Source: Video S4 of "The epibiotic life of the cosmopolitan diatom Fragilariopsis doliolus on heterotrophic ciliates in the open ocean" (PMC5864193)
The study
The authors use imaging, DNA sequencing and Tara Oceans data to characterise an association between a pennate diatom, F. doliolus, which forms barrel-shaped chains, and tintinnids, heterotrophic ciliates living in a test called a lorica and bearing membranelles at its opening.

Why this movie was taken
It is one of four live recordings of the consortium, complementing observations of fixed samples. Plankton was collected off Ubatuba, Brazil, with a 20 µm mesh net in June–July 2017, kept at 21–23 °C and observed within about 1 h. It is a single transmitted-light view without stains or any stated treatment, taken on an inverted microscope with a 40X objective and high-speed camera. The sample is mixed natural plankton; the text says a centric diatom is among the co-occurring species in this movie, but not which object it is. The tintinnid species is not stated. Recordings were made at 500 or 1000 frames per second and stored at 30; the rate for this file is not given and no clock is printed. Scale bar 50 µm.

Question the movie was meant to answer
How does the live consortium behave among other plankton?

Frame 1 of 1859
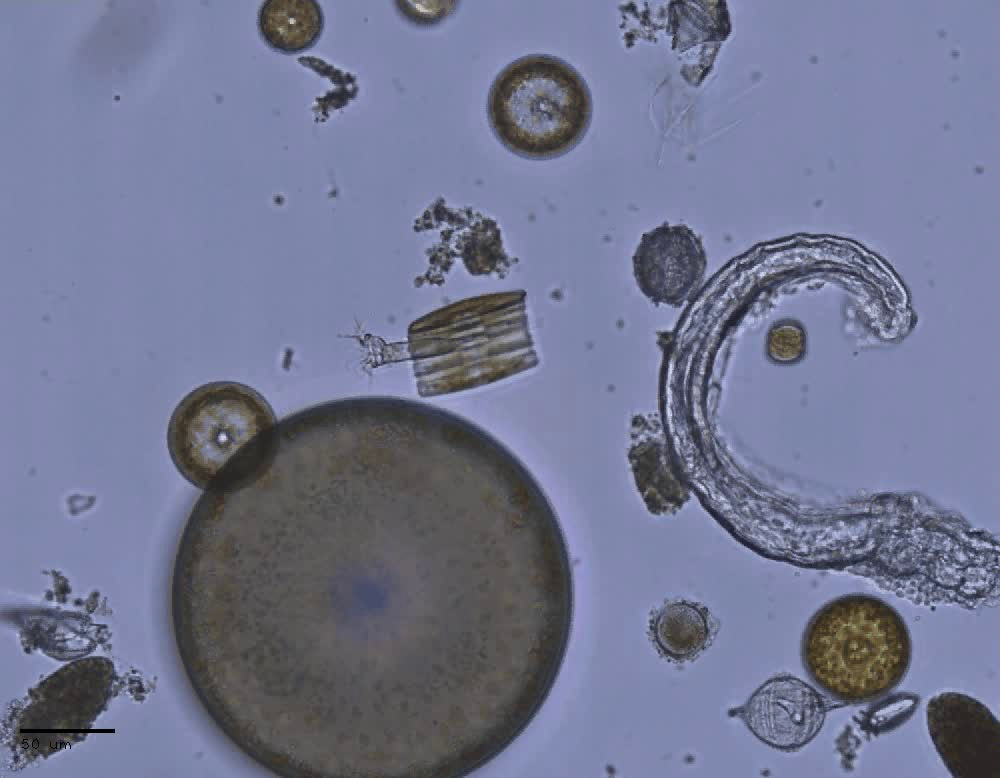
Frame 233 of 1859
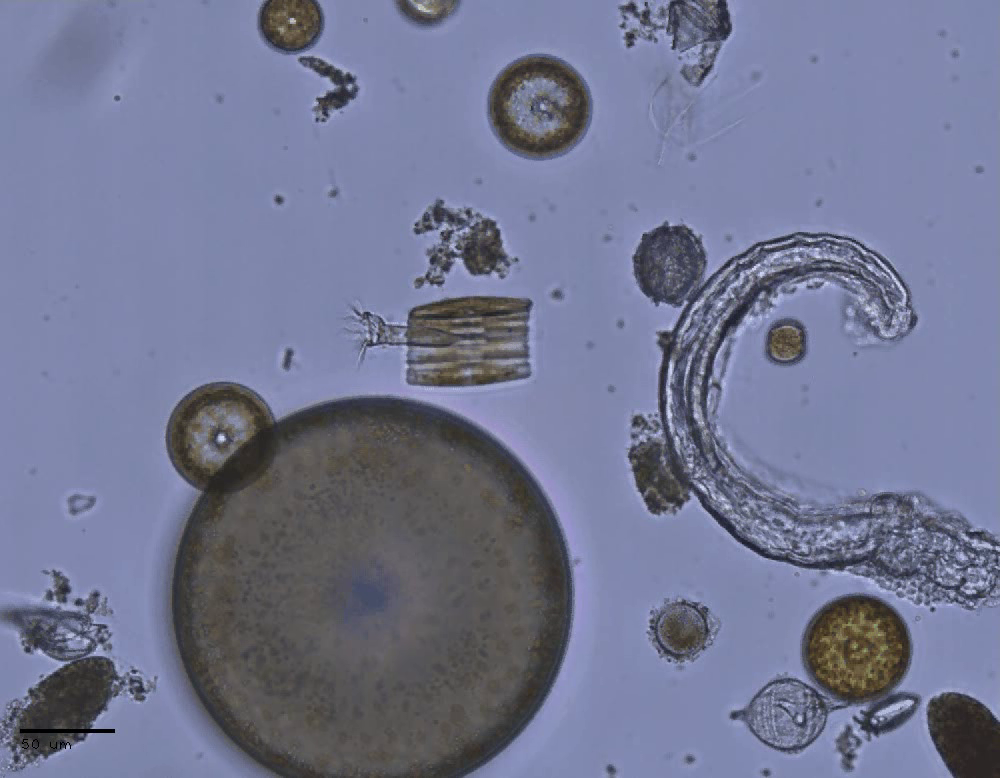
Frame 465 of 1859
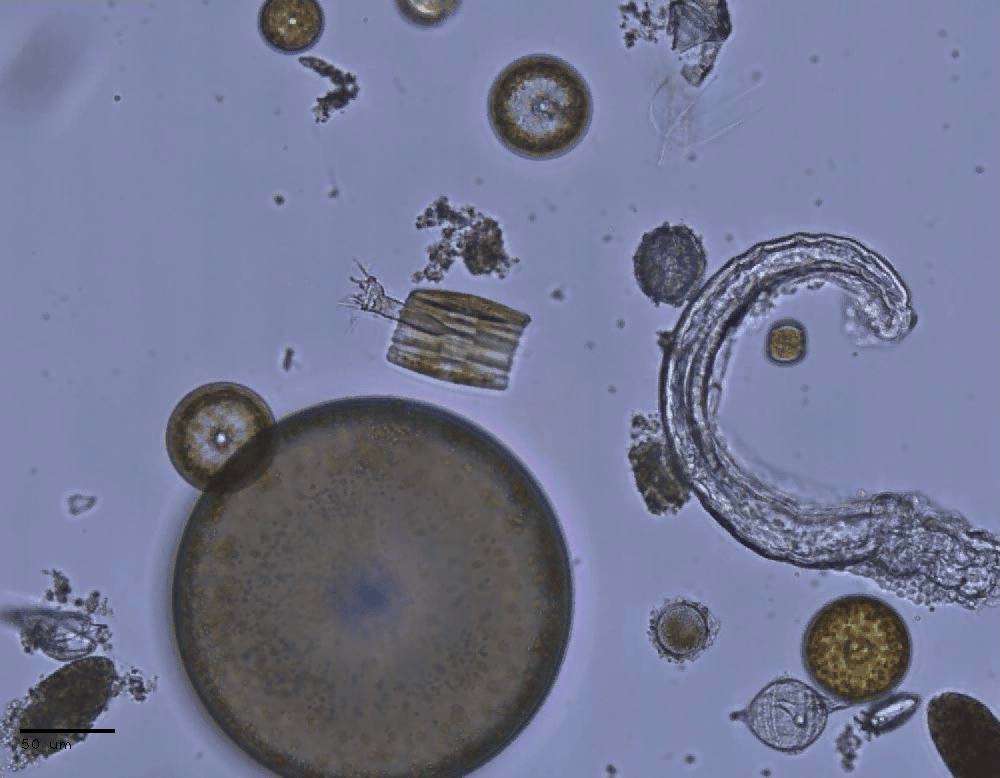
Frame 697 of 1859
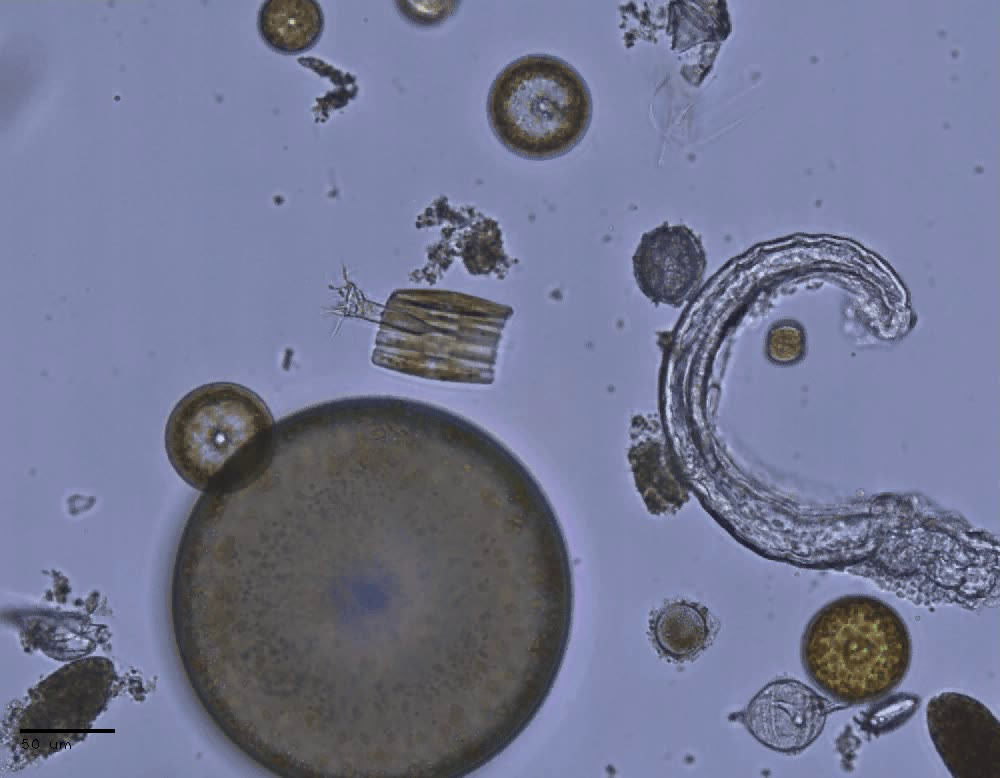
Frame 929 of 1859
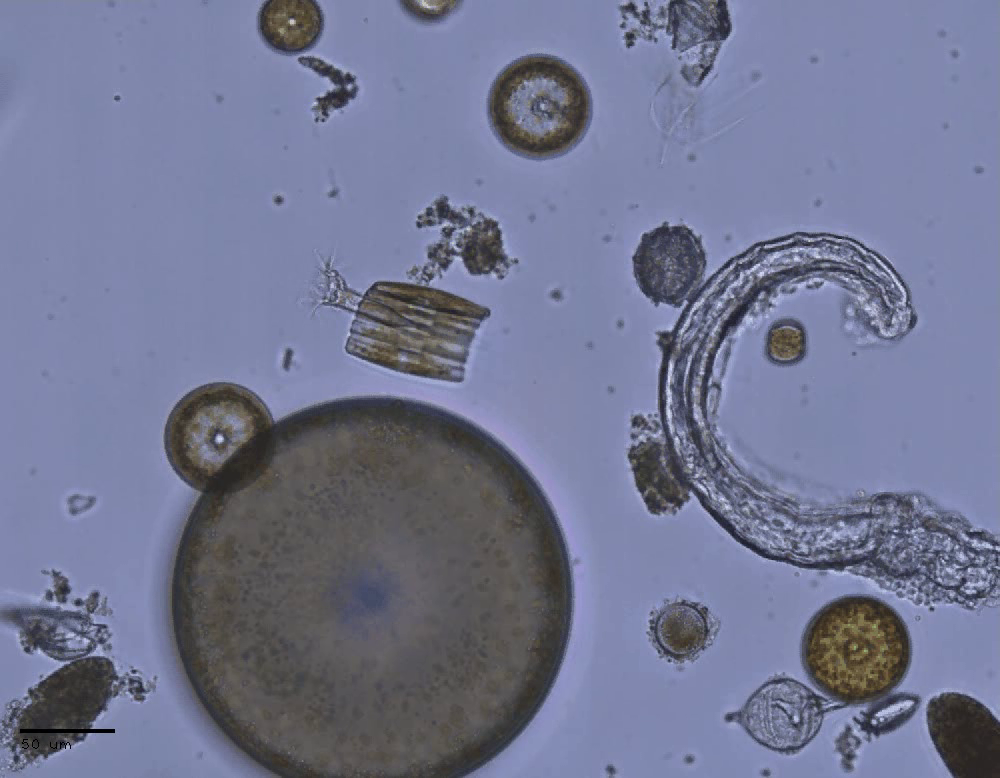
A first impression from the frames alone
Reverse, turn, then creep forward, triggered near the diatom load and not near the ciliate's own front. Seen: the pair advances, backs up about 13 µm once the barrel's front corner is about 1 µm from the rim in this view, then turns and moves forward. Small objects ahead of the mouth shift toward the ciliate during the tow and away during backing, which supports a reversed current. The ciliate never retracts. Established: this order resembles the avoiding reaction of Paramecium. Inference: if the disc was the cue, the barrel passed it on, mechanically or through altered flow, because the ciliate's naked front was farther from the rim. A spontaneous reversal would look the same.

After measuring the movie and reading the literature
Ciliate backs away when its diatom nears obstacle
A shelled ciliate carrying a barrel of diatoms slows, reverses, turns and swims off when the barrel, rather than its own mouth, comes within about 2 µm (in this view) of a large disc; in one sister movie a similar reversal begins just as the barrel meets a dinoflagellate's horn, but a cause has not been tested.

The cause is untested: nobody touched the diatom alone, reversal rates near and far from solids cannot be compared, and depth in S4 is unresolved. What follows rests on three reversal onsets in four movies.

A tintinnid tows its diatom barrel past the rim of a giant disc. The reported manoeuvre is real. Rigid tracking shows forward motion at about 17 µm per 100 frames, slowing from frame 90, reversal at about 112, backing of 13.4 µm that peaks at 20 µm per 100 frames, then a turn of about 27° and slow forward swimming. Reference objects hardly move.

The geometry favours the barrel as the cue. Its gap to the rim shrinks from 3.9 to 2.3 µm before reversal, while the ciliate's neck recedes from 23 to 27 µm and its nearest detected membranelle from about 6 to 10 µm. The reader's 1 µm is too small, and no touch is visible.

The particle claim holds only in part: the small disc shifts as described, the rod does not. Better evidence of a reversed current is the giant disc, which pivots half a degree from frames 105-113, its near rim moving opposite to the backing barrel, without a matching step in two reference discs. Barrel drag would turn it the other way, so I infer a jet from reversed ciliary beating.

Video S3 gives the clearer event. The barrel corner closes on a Ceratium horn tip, meets it at frames 553-561, and forward swimming becomes backing by 577, the mouth about 20 µm away. Later a membranelle touches the horn and the pair backs again. So two of three onsets begin at the barrel, one at the ciliate, none in open water.

Against a fixed reflex, the S4 barrel later passes a few µm from debris with slowing only. Against any contact cause, S3 opens backing and S2 backs throughout, causes unseen. The S3 horn was also drifting toward the barrel, without separate deflection. I put barrel-borne cueing in S4 at about 55%.

The source paper already says that the diatom envelope lets the tintinnid sense a centric diatom in this movie before lorica contact. It gives no measurements and assigns S3's turns to membranelles. Backing, turning and resuming is the avoiding reaction measured in Paramecium at pillars, where it may be spontaneous or delayed and follows about a tenth of contacts. The idea is the authors'; the additions are measurements, the disc pivot and one barrel-contact event.

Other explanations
1. Spontaneous reversal that happened near the disc. About 22%. For: S3 opens backing and S2 backs throughout, causes unseen; Paramecium also reverses spontaneously. Against: 0 of 3 visible onsets lie away from a solid; S4 had a gap under 4 µm in only 26 of 427 forward frames. The start of the movie was chosen by the authors, so no chance probability is computed.
2. The ciliate sensed the giant disc or the small disc about 25 µm ahead through membranelles, feeding current or a chemical cue. About 20%. For: membranelle pixels within about 6-10 µm of the rim; flow couples to both discs; the second S3 onset is membranelle-borne. Against: membranelles were nearer the rim earlier without reversal.
3. Passive bounce or wall-flow effect. About 2%. Against: backing as fast as towing over about 130 frames; disc pivot opposite in sense to barrel drag.
4. Editing, stage drift or focus artefact. Under 1%. Against: reference objects shift by about 0.3 px or less in this interval while the barrel moves 25 px.

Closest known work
PMC5864193 (opened, source) is nearest. Same: says the diatom lets the tintinnid sense a centric diatom in S4 before lorica contact. Differs: unmeasured, and S3 is attributed only to membranelles. Left as new: the S4 kinematics and distances, the disc pivot as a readout of the reversed current, and one barrel-contact reversal in S3.

PMC10206458 (passages opened), Paramecium and pillars. Same: backing, reorientation and forward swimming after contact; such reactions can be spontaneous or delayed and follow only about 10% of contacts. Differs: the bare cell touches the obstacle, with no epibiont or lorica between.

PMC12343039 (title and opening only), tintinnid loricae with agglomerated diatom fragments. Differs: structure, not behaviour.

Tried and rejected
- Small-spot tracking ahead of the mouth: near spots were static within about 0.3 px or locked onto the ciliate; no flow field, and no support for a general particle shift.
- Debris-barrel distance: one script crashed; the rerun gave unreliable masks. Not used, including its 'fraction of frames' figure; only a by-eye statement from a check is given.
- First circle fit of the disc failed; replaced (rms 0.19 px).
- A check membranelle distances at frames 113 and 117 (1.5 µm) lie at x 371-374, in the barrel-corner shadow; rejected in favour of a check.
- Column-brightness test of the S3 corner-horn gap was not decisive by itself; the enlarged frames of the same call show the gap closing.
- Depth of rim versus barrel: not resolvable from one view.
- Horn deflection at first S3 contact: the horn was already drifting upward; none claimed.
- Searches found no tintinnid reversal study; limited to open titles and abstracts.

